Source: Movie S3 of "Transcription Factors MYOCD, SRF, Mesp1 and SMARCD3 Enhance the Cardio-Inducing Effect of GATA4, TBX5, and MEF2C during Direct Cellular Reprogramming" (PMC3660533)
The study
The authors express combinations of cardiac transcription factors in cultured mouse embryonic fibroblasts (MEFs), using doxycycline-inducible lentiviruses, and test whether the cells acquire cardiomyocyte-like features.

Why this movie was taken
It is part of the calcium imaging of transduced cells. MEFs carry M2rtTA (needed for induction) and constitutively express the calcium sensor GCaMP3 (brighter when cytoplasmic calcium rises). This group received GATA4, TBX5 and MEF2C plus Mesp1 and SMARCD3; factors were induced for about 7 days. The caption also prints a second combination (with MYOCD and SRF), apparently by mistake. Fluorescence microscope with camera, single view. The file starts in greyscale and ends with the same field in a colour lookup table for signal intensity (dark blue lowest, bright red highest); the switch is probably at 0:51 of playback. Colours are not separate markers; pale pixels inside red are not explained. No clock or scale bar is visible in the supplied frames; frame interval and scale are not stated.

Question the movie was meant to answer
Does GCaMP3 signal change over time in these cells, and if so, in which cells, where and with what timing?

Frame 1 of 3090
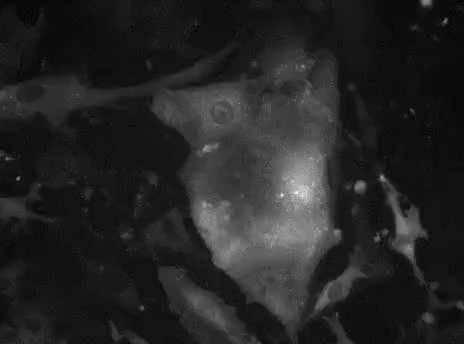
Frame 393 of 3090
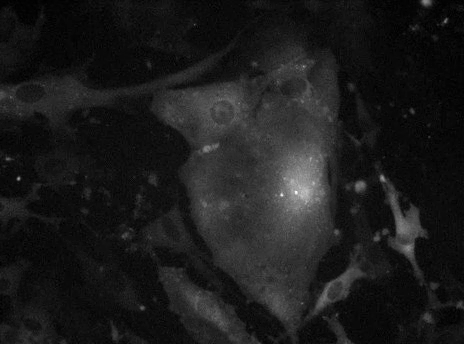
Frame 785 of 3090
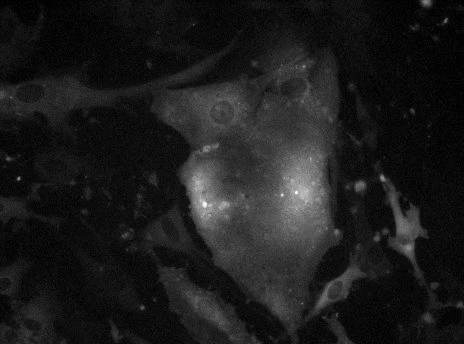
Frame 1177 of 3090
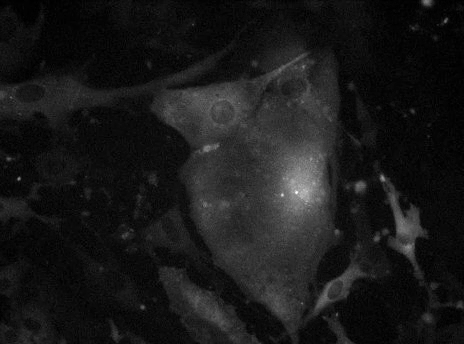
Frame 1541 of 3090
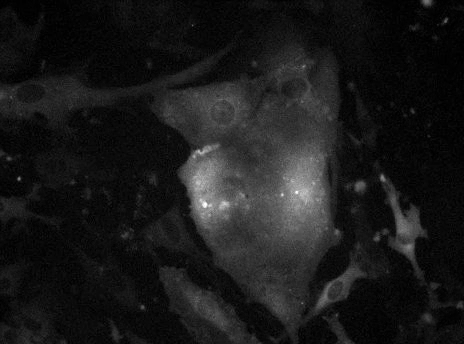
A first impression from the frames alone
Waves from opposite directions both end near one fixed core, suggesting a hidden border between two cells. Seen: tip waves raise the flank below the core but not above it (706; map 2294, 2999). Lobe waves raise the flank above and around the core but not the lower body (177, 1059; map 1765, 2558). The core stays bright at rest. The lobe wave ends before reaching tissue recently used by the tip wave, so refractoriness left by the tip wave does not readily explain its stop. Inference: two cells may meet or overlap at the core, whose brightness would then be the sum of two sensor-filled layers. A poorly excitable thick region is the alternative.

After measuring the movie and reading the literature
Opposing calcium waves stop near one bright spot
In one patch of reprogrammed mouse fibroblasts, two calcium waves from below and two from above all faded at a narrow zone through a bright spot, but whether a border between cells or poorly responsive cytoplasm stops them is untested.

The cause of the stopping is untested, and the one continuity test I could run did not support a shared cytoplasm.

A large, flat, kite-shaped patch carries slow calcium waves. One kind starts at the lower tip and climbs; the other starts at two foci in the upper right lobe and descends the same flank. The first reader saw both end at a spot that is bright at rest and proposed a hidden border between two cells.

The stopping is real in this one patch: 2 of 2 lobe waves and 2 of 2 followed tip waves end there, and no recorded wave crosses the core at full strength. Difference images show a dark bar across the flank. The middle of the core, with the strongest resting fluorescence, rises least and is not clipped. The colour half appears to replay the grey half, so there are no further repeats.

The zone is not a sharp line. By half-maximum the two tip waves agree within 2 pixels and the lobe waves end 17-37 pixels away. By absolute threshold the tip edges differ by up to 10 pixels, the first lobe wave goes 8-14 pixels further than the second, and the faintest footprints in cycle 1 touch.

The interpretation is only partly supported. Overlapping layers should make the core respond to both waves; it responds weakly to both. Two abutting cells remain possible: the lobe fires from its own foci, before the left-edge wave reaches it. I had read cycle 1 as a left-side wave bridging the two territories, because peak times progress along that path. A fit shows that lobe and upper-flank signals explain the middle region without it (R2 0.95-0.98). In cycle 2 the leftward territory's spread fades midway. Passage is therefore shown in 0 of 2 cycles.

Refractoriness poorly explains the tip endpoint, unchanged by half-maximum after a deep and a shallow lobe wave, but may contribute to the lobe endpoint. Two events per direction cannot settle it.

I infer a persistent zone of poor conduction, from weakly excitable cytoplasm (35%) or a leaky border (20%), with a sealed border close behind (30%). Widefield blur and similar edge widths prevent a choice.

Figure 6F prints part of the sequence; the passages read do not discuss it. Abortive waves and opposing waves that cannot cross are known. Movies S2 and S4 do not test the point.

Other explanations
1. Two sealed cells abutting at the core (about 30%, raised after). For: near-complementary flank territories; tip stops agree by half-maximum; the lobe fires from its own foci before the left-edge wave reaches it (frames 25-49 and 841-865); unequal intervals (lower body about 750 frames, lobe about 850, one interval each); no proven bridge. Against: lobe endpoint shifts 8-14 px; no membrane line visible in the high-passed resting mean, which widefield could miss.

2. Two overlapping sensor-filled layers making the core bright (about 5%). Against: an overlap should respond to BOTH waves; at y=192 dF is only 24 and 13 (tips) and 4 (lobe2). For: low-level footprints meet within a few pixels, so a very thin overlap within blur survives.

3. Refractoriness left by the opposite wave (about 10%, lobe side only). For: lobe1 went deeper after a weak tip0 (dF about 34 at y=210, offset included) than lobe2 after tip1 (about 97). Against: tip half-maximum stop is unchanged after deep and shallow lobe waves. Each comparison is 2 events, tip0 is truncated, and lobe1 is also stronger.

4. Display artefact: rejected; the gap is not clipped and absolute dF, not only dF/F, is low. Out-of-focus blur does set the apparent width.

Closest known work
Nearest opened: PMC4300085, hybrid model of IP3-receptor calcium waves in which abortive and propagating waves coexist and colliding fronts annihilate; cites abortive waves in Xenopus oocytes. Same: waves dying inside cytoplasm without a membrane. Different: uniform 1-D model, no zone stopping waves from both sides at separate times. PMC3531288 (opened): endothelial cell chains coupled by gap junctions; two waves cannot cross because of refractoriness; cell-to-cell delay varies about twofold. Same: stopped opposing waves and variable passage at borders. Different: simultaneous stimulated waves in known cells; here the waves are spontaneous and arrive at different times. Not opened: PMC5640625, PMC2928752 (astrocyte waves), PMC3935923 (GCaMP in induced cardiomyocytes). Left as new: only the description of a two-sided stop zone in one patch of these reprogrammed fibroblasts; six searches made.

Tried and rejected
Left-side bridge in cycle 1 as proof of continuity: withdrawn, traces are explained by lobe and upper-flank signals. Tip stop fixed within 2 px: holds only for half-maximum; 0-10 px by absolute threshold. Edge sharpness as a membrane test: uninformative, outer edges 5-22 px versus stop edges mostly 12-20 px, wider (up to 47 px) in some lobe1, lobe2 and tip2 columns. Front slowing: not evident. Membrane line in resting image: none seen, not decisive. Colour half as independent repeats: rejected. Saturation hiding the gap: rejected. Opposing waves in S2 and S4: none in sampled frames. Speed: dropped, Fig. 6F and 6K clocks disagree.

